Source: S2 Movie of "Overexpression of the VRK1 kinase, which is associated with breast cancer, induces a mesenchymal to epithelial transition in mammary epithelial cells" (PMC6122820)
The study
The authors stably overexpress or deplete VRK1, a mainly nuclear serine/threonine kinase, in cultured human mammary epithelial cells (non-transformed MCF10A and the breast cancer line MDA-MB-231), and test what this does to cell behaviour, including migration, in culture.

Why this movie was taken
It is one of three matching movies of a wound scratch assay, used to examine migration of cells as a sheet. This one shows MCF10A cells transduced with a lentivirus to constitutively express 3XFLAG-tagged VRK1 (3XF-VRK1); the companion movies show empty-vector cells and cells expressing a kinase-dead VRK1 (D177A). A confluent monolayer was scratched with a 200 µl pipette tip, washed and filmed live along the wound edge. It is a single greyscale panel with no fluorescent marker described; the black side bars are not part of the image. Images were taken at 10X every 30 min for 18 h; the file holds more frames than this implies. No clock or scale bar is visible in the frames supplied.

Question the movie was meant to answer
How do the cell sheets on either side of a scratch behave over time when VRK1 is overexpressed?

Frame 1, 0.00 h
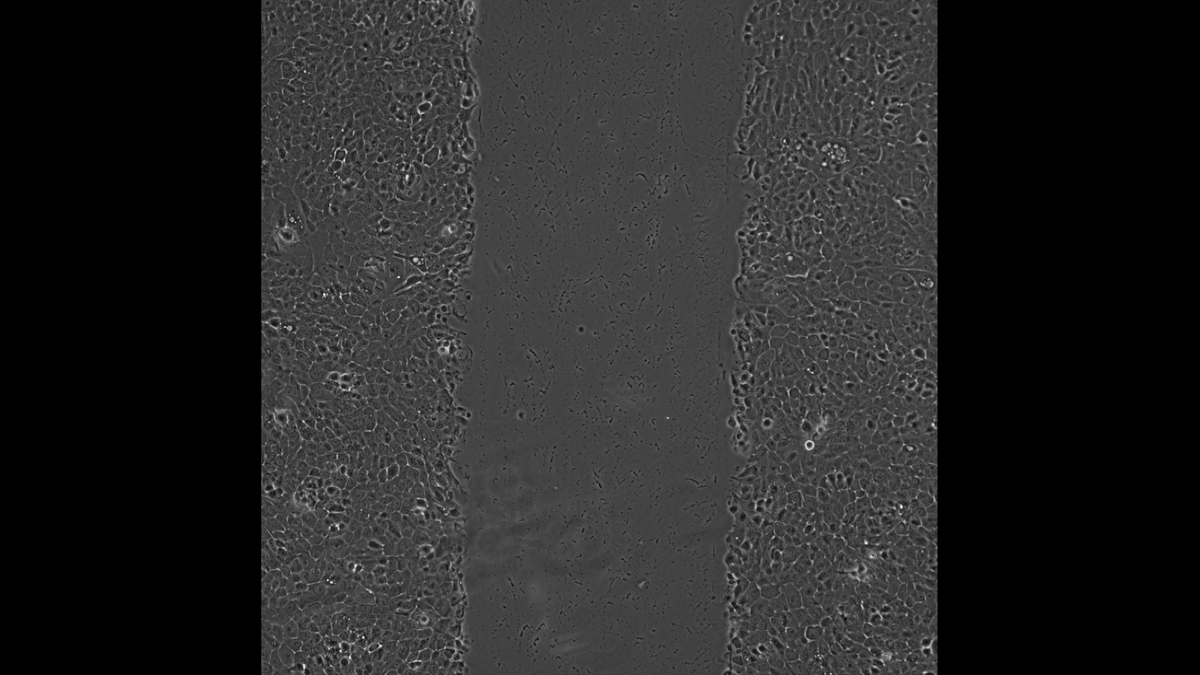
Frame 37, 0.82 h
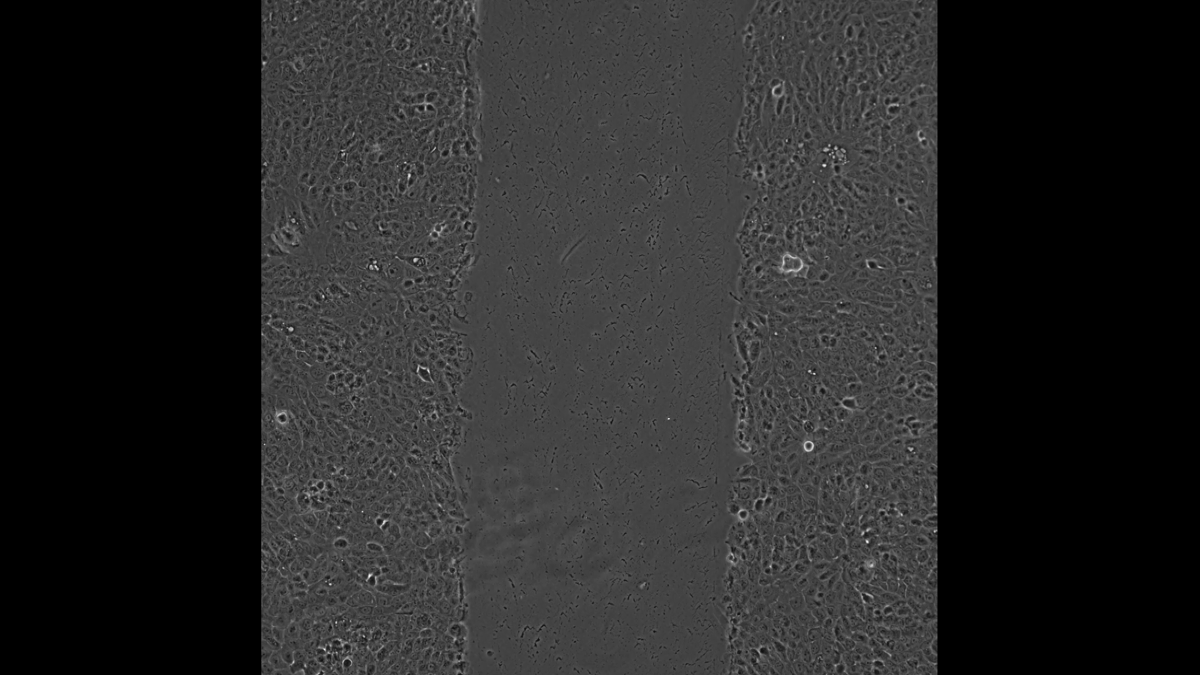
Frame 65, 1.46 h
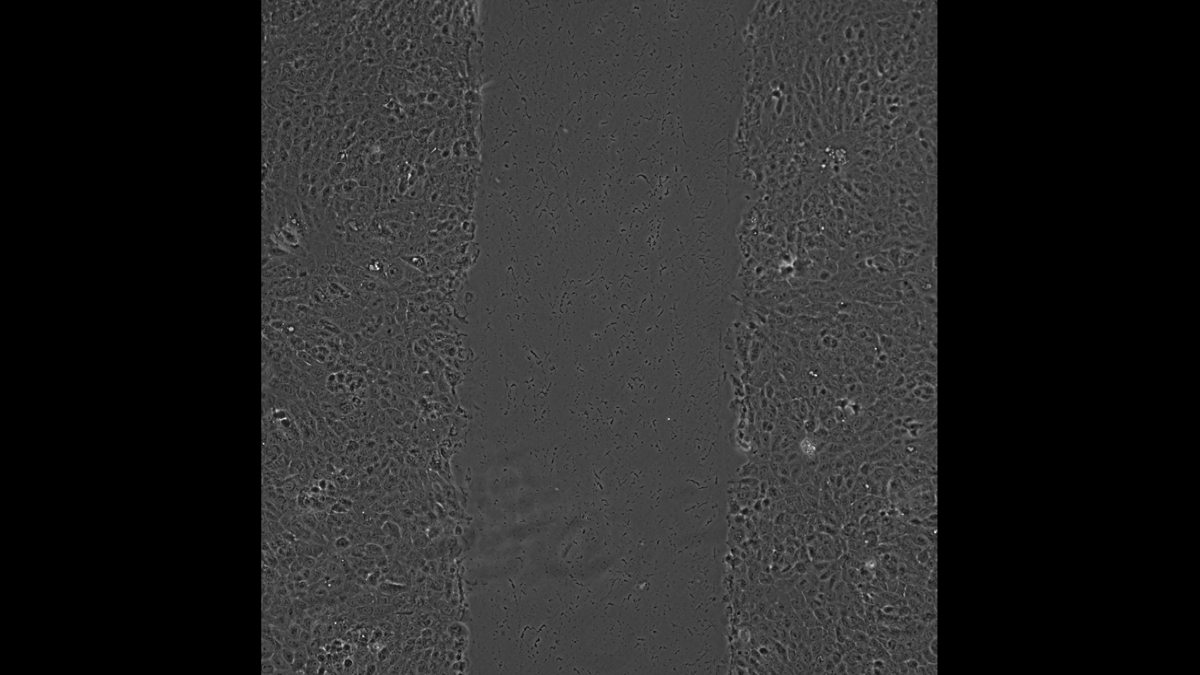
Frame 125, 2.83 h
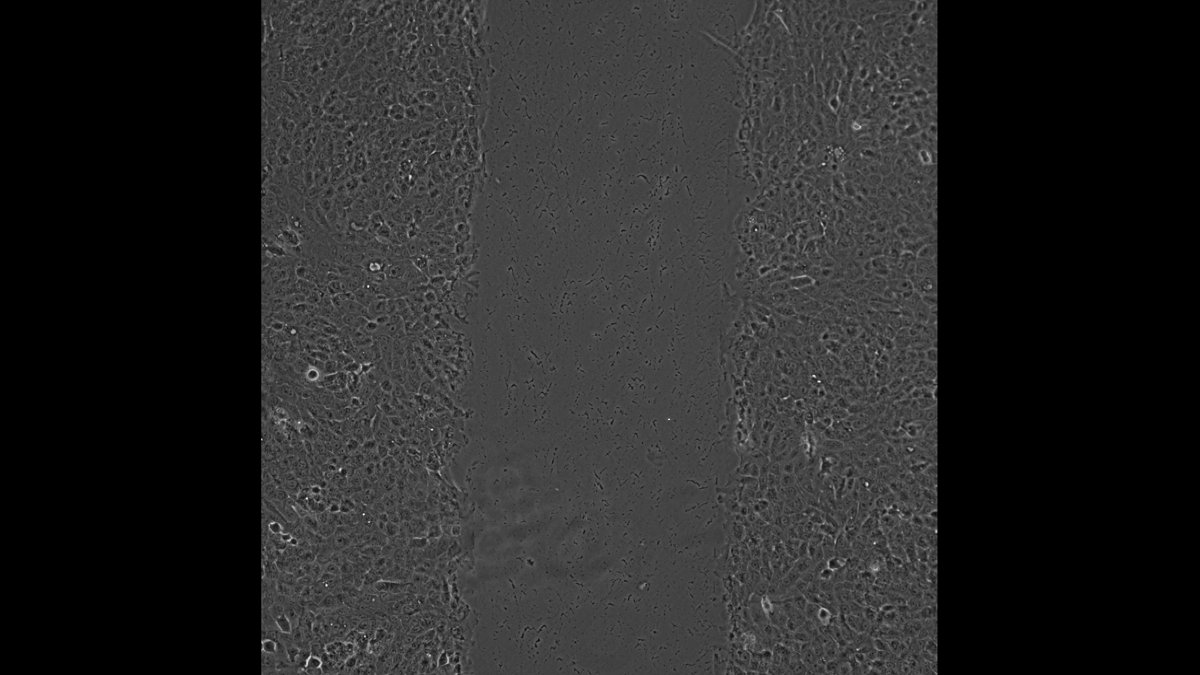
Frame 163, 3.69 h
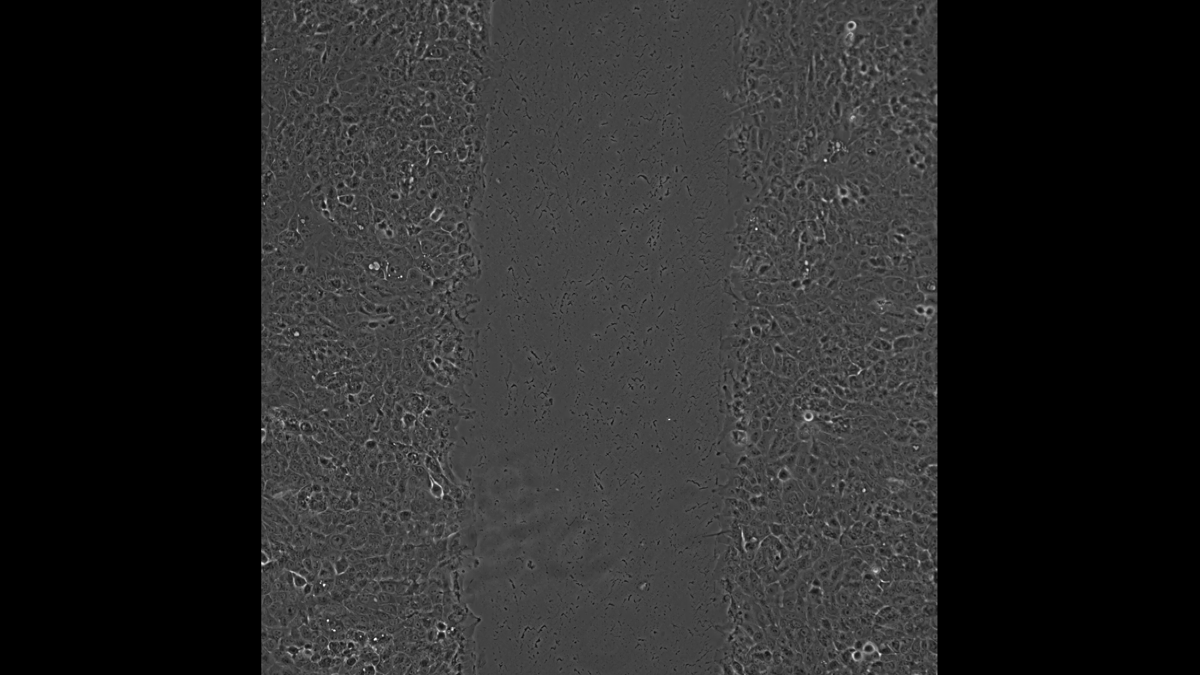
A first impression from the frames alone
One small site in the sheet hosts repeated rounding or death, then a cluster that stays put for hours and is neither cleared nor carried forward. Seen: a phase-bright sphere present from 0.00 h becomes granular at 1.46 h and disperses by about 3 h. By 3.6-3.7 h a second refractile sphere sits within a cell or two of the remains and lasts to about 6.8 h, with tapered neighbours pointing at it. At 7.2-7.7 h a bright body lies inside an oval outline. A vesicle-rich cluster ringed by elongated cells then holds nearly the same spot until about 13.8 h, while the margin ahead moves away. The notes treat these as separate events. Inference: successive death or extrusion at one focus, an engulfed cell (MCF10A cells can undergo entosis), or a small lumen or dome-like rosette. Repetition in one place suggests a local cause, such as neighbour-induced death or an unrelaxed mechanical focus. Debris stuck on top of the sheet is the simplest alternative.

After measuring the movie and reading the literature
Two neighbouring rounded cells break up and linger
Beside one closing scratch, two neighbouring cells round up and appear to break down one after the other, and a crowded knot remains there for hours, moving little because the tissue at that depth moves little.

What cannot be tested comes first: there is no death marker, membrane label or z-stack, and the full sequence was seen at one site in one movie.

The spot the first reader described is real. The file contains 44 distinct images, with a steady stage after a 2 px early shift. A bright round cell sits at the site in the first three images, then turns granular and smears out. Touching its upper side is a dark, vesicle-filled rounded cell, present from the first images, and the second bright sphere arises from it at img 8. So these are two neighbours, both abnormal when filming began. Sphere 2 lasts eleven images, drifts 14 px away from the wound, then deforms and shrinks at an oval outline. Granular remains lie beside it to img 16-17. A crowded knot follows, with bright pockets at img 25-28 and a fresh rounded cell at img 29, before it becomes crowded tissue.

The knot's staying put is not special: between img 18 and 34 it moved 13.6 px towards the wound, adjoining rows 11-18 px, the margin 41 px.

How usual is it? Of 10 lasting rings in this movie, 3 end in granular material (two are this site), 1 leaves a lasting knot, and at least 2 look like dividing cells. A bright ring alone is therefore not proof of death. In the vector movie 0 of 19 lasting rings clearly burst; most persist as pale rings. Close sequential rings are not in excess here (p=0.10-0.36); a weak excess in the other wound (p=0.011) may be the same rings found twice.

The plainest reading, about 0.65 and for this site only, is breakdown of two adjacent dying cells in a crowded patch. Death, uptake and crowding are inferred. Uptake of the second corpse or a small fluid pocket may contribute; loose debris does not fit a sphere that develops from a visible cell. Nothing ties the event to VRK1.

A side finding matters for controls. S1 (vector) and S3 (kinase-dead) overlap with correlation 0.90-0.92 at a fixed shift, image for image: they show one wound. The 2024 correction states that the kinase-dead images of Fig 2A were incorrect and, as read, does not mention the movies.

The source paper reports only closure here; Fig 3 and the three supplementary figures do not show the event. The nearest work opened, in MCF10A, reports dying cells protecting neighbours for 3-4 h. This is one more case of a known kind, of low interest.

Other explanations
1. Debris resting on the sheet: persistent pale rings in S1/S3 drift with tissue. Against: sphere 2 develops in place from a visible cell and sphere 1 bursts in place. About 0.1.
2. Entosis or engulfment: small ring inside an oval outline at img 18. Against: the outline encloses several cell-sized bodies, no crescent host nucleus seen, sphere exposed for ten images first. Late uptake of a corpse is likelier than entosis. About 0.1.
3. Small lumen, dome or cell pile: smooth pockets at img 26-28. Against: they change every image or two. About 0.1; could coexist with the main reading.
4. Death induced by the first corpse, or a mechanical focus: closeness. Against: the second cell was already abnormal; sequential close pairs in S2 do not exceed a shuffled null (1 pair, null 0.36, p=0.36; tracks of 2+ images 2 pairs, null 0.64, p=0.10). That test is weak: few tracks, and divisions are mixed in. About 0.05.
5. Prolonged mitosis: rings that end in two daughters do occur. Against: those lasted 3 images, sphere 2 lasted 11; sphere 1 ended in granules; no daughters seen. About 0.05.

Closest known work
Nearest opened: PMC11308913 (passages read): live MCF10A epithelium in which a dying cell sets off ERK waves that protect neighbours for 3-4 h. Same cell line; differs in starved cells, fluorescence, and protection rather than a second loss. What is left here is a single label-free sequence of two adjacent cells and a lasting knot.
PMC12528690 (passages read): apoptotic cells leave attached vesicle remains at the death site (A431, MEF and others). Similar lasting granules; identity unproven here.
PMC5505699 (passages read; no MCF10A match): entosis in adherent epithelium through mitosis after Cdc42 loss or in cancer lines. No such entry seen here.
Abstracts in search only: PMC3779319 (apoptosis-induced apoptosis in fly wing discs), PMC7810754 (closure around an extruding apoptotic cell), PMC10690596 (epithelial domes).

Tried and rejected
Repeated frames: 44 held images, no effect on the sequence. Stage drift: about 2 px, early. Pinning of the site: not distinct from adjoining rows.
Excess of sequential rings: not significant in S2. In S1 it is weakly positive (tracks of 2+ images, within 35 px: 10 pairs, null 5.4, p=0.011; with uniform positions p=0.0015); S3, the same wound, p=0.10 shuffled and 0.001 uniform. This goes against a flat "no clustering", but a ring lost and found again counts twice (e.g. S1 x787-792,y385) and rings include divisions, so I draw no conclusion from it.
First margin measurement failed (dish texture), redone.
"Ordinary in the other wound": narrowed, since granular break-up was 0 of 19 in S1.
VRK1 effect on ring number (10 tracks in 44 images of S2, 19 in 36 of S1): not claimed, one wound each and contrast differs. Scoring of track ends was by eye, unblinded.

